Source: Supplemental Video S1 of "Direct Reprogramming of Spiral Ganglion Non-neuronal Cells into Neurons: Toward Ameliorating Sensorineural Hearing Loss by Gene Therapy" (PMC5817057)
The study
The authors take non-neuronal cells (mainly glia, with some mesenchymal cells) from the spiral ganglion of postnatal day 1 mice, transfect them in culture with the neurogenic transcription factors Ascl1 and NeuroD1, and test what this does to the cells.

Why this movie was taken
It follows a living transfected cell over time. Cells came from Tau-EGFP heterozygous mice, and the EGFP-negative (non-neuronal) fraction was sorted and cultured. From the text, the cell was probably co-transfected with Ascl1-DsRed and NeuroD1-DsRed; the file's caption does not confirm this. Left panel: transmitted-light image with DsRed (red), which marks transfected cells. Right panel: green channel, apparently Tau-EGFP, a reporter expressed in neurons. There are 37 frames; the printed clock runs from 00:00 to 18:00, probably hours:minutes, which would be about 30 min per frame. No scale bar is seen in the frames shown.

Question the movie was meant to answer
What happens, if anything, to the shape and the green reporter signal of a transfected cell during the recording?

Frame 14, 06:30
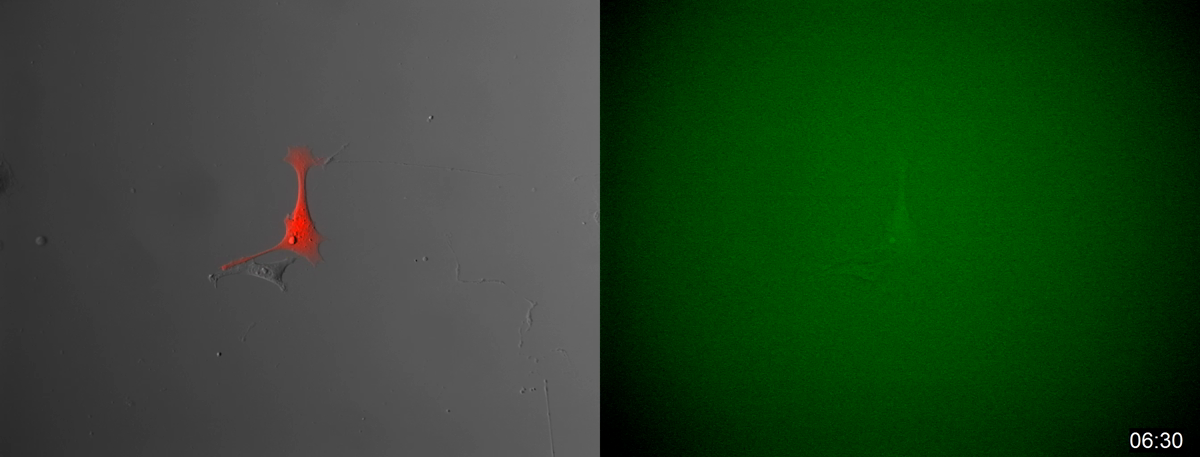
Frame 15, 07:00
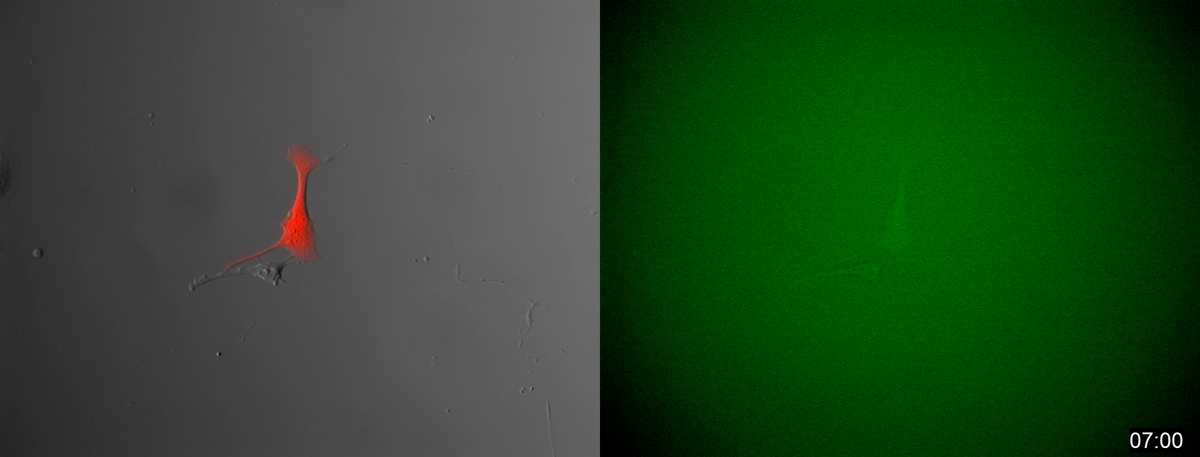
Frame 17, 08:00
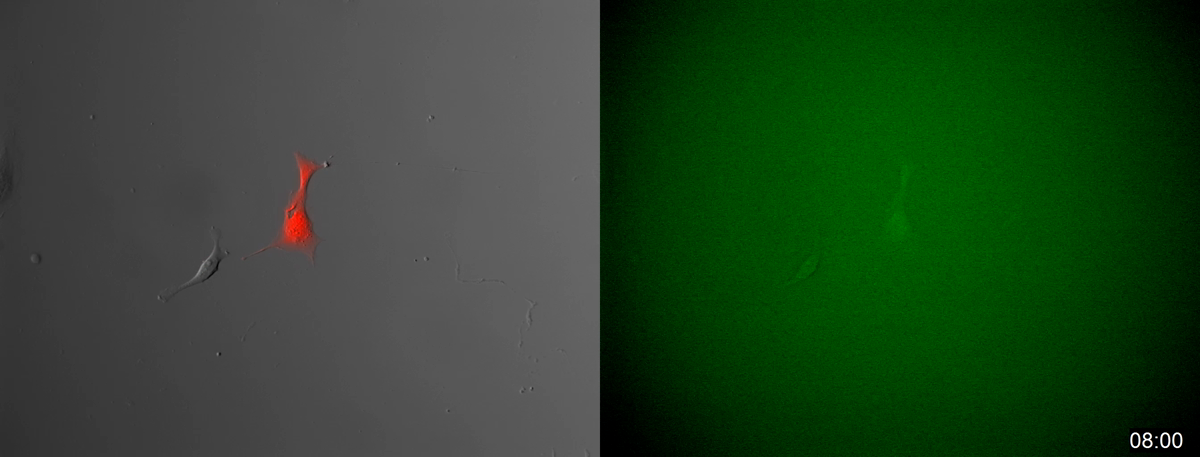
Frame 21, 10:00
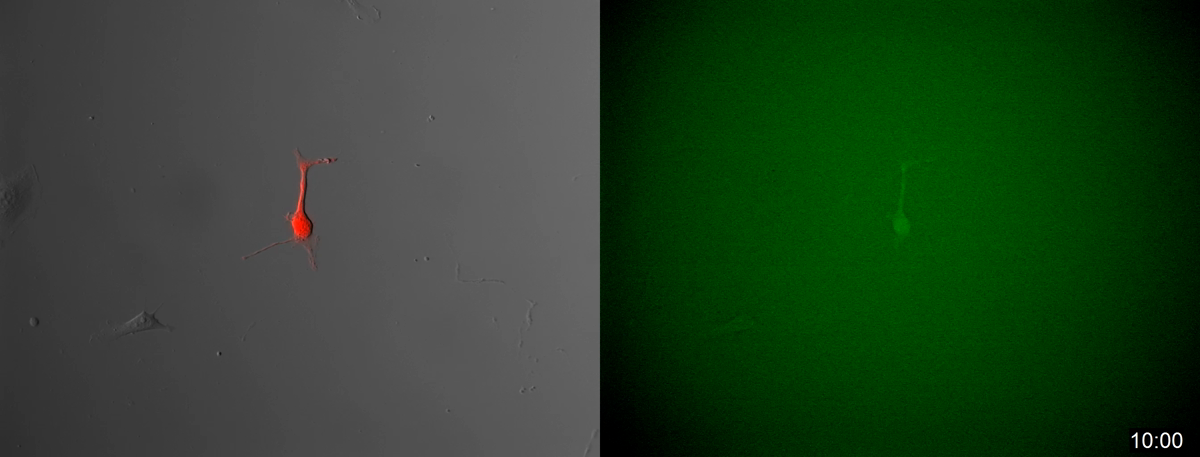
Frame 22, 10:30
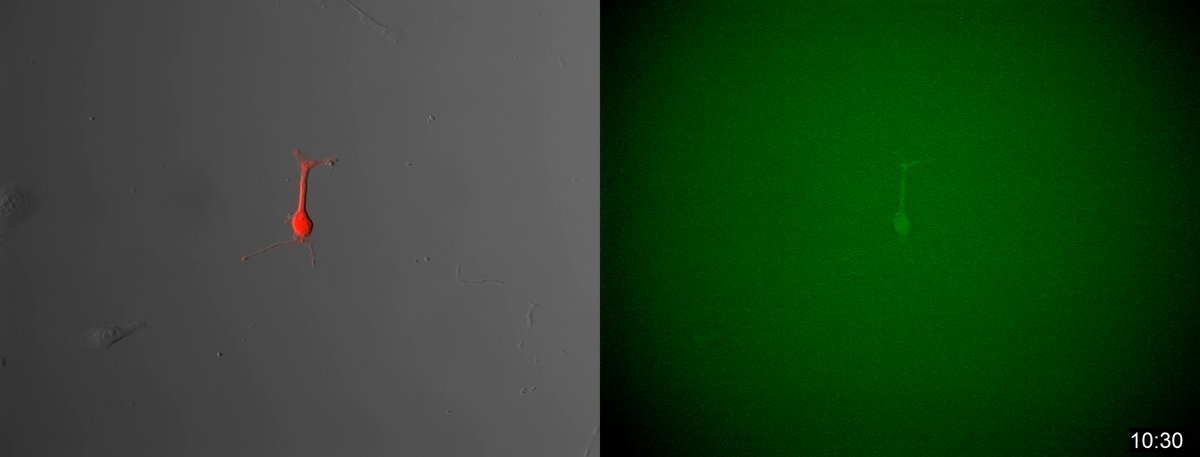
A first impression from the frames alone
Hours of flat, spread behaviour end in one switch-like compaction to a stable soma-and-shaft form. Seen: at 08:00 the body is still flat, though narrowed, with a gap or vacuole-like structure at its flank. By 08:30 it is a rounded soma on a slender shaft with a forked tip and thin basal processes. It never respreads fully in the next 9.5 h. The DsRed-negative neighbour, which had pulled away by 08:00, meets the side process again in the same 30-min interval. Known: cultured Schwann cells can turn from multipolar to bipolar in about half an hour (cited in the notes). Inference: the lasting compaction looks like a switch between two mechanical states, for example loss of adhesion plus raised contractility, rather than gradual neurite growth. Transcription factors could have primed it and contact, stress or phototoxicity could have triggered it. The persistence is the unusual part, because earlier shape changes all reversed.

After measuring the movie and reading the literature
Reprogrammed glial cell shrinks into neuron-like shape
In the one cell filmed, a flat cell given a nerve-making gene narrowed over hours and then lost about half its spread area within 1.5 hours, leaving a small body on thin stalks that looks like a neuron; the lower stalks were left behind by shrinkage, one upper branch grew, and the total green signal showed no clear rise.

What cannot be tested comes first. This is 1 event in 1 cell of 1 movie, with no DsRed-only movie and no cytoskeletal marker. Its cause, mechanism and frequency are open.

Seen: a spread cell carrying Ascl1-DsRed (day 4 after transfection) becomes a small soma on a shaft with a forked tip and thin basal fibres. Its projected area is 2545-2866 px to 07:00, then 2385, 2121 and 1224 px at 08:30, and 813-1329 px in all 20 later frames. The largest step is -897 px against a prior step SD of 91, at 5 of 5 thresholds. Drift and repeated frames do not explain it.

The stronger wording fails. Area began to fall two intervals earlier, and the body had narrowed from 66 to 36 px between 03:30 and 08:00. The later form is not stable: the soma slims and moves along the shaft and back, the upper arm fans and collapses, and a thin veil reopens at the base. Only the low spread area persists.

The basal and side processes are remnants. In the five frames tested from 08:30 to 12:00, 83-100% of their pixels lie in the 08:00 footprint, against 24-68% for shifted masks. The upper right branch is the exception, only 9-39% inside, so it grew. Thus in this cell the form is mostly carved by retraction, with some outgrowth. Retained anchors argue against general loss of adhesion; contractility is inference.

Green per pixel rises from 3.46 to 5.62, but the integrated signal goes from 13512 to 12498. Normalised to the fading background it goes from 153 to 158, p = 0.10, so a small rise is possible. A doubling would be plain; a 1.3-fold ramp is only just seen. The caption says Tau-EGFP is upregulated; in these pixels, compaction is enough to explain the brighter look. This does not contradict the fixed cells of Figure 4C or the RNA of Figure 5.

Contact remains a possible trigger: the neighbour touched the cell for six frames while its body narrowed, and touched the process tip again at 08:30. However, it was apart at 08:00, with area loss already under way.

The nearest known result is that 40% of 20 unmodified multipolar Schwann cells became bipolar within half an hour (PMC3522601). Retraction versus neurite extension is already debated for stem cells (PMC8187441). No figure or supplement plots this time course. It is a new example of a known kind, useful mainly as a caution about judging conversion by shape and brightness.

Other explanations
(These overlap.) (a) Ordinary Schwann-cell-like shape change: unmodified cells did this within half an hour, 8 of 20 multipolar to bipolar (PMC3522601). Against: low area for 9.5 h here, with no comparable duration in the passages read; this cell's identity as glia is unknown. About 30%. (b) Ascl1-driven differentiation, the authors' view: 49% of Ascl1 cells became TuJ1+ in fixed counts; right timing; one branch grows. Against: no clear rise of integrated green; no control movie. About 40% that Ascl1 contributed. (c) Contact as trigger: raised on re-check, since body width falls from 60 to 42 px during the six contact frames and the final touch coincides with the main step. Against: the cell had separated at 08:00 with area loss already under way, and the first 2 h of contact brought little area loss. One event; about 25%. (d) Light or transfection stress: not tested. Against: 9.5 h of active motility without blebbing, and untransfected cells keep moving in the same field. About 15%. (e) Mitosis or death: no division or fragmentation in 20 later frames. Under 3%. (f) Drift, repeat frames or threshold: excluded; focus was not measured separately.

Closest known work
Nearest: PMC3522601 (opened by keyword). Isolated Schwann cells switch spontaneously among unipolar, bipolar and multipolar forms, often within half an hour, with the soma moving along a process. Different here: Ascl1-transfected spiral ganglion non-neuronal cell, low area for 9.5 h, processes mapped to the former footprint. PMC8187441 (opened by keyword): stem cells in neural medium contract to round cells and then grow neurites; reports the older criticism that such forms come from cytoplasmic retraction. Different: chemical induction, complete rounding. PMC6249511 (opened by keyword): same constructs in purified spiral ganglion glia, endpoint counts; no time course found. PMC10848534 (abstract opening only). Left as new: one measured example in Ascl1 reprogramming of these cells, with retained processes and no clear rise in integrated green.

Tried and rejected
Total DsRed as a volume measure: rejected, clipping rises at compaction. Patch phase correlation for drift: unreliable in both patches; a single debris spot was used, and a second spot had too little contrast. Process-tip tracking: intermittent because the fibres are faint, so replaced by a footprint test with shifted masks; that test is uninformative in frames 30 and 34, and with the frame 1-17 footprint the shifted masks also score 0.79-1.0, so only the narrow footprint discriminates. The earlier wording that contact did not compact the cell was too strong: narrowing ran alongside contact. Green: raw integrated signal falls over time (rho -0.60) while the background-normalised one rises slightly (not significant), so no direction is claimed. Searches for rapid retraction-made form in Ascl1 reprogramming found no direct match, covering only titles and abstracts of open papers.

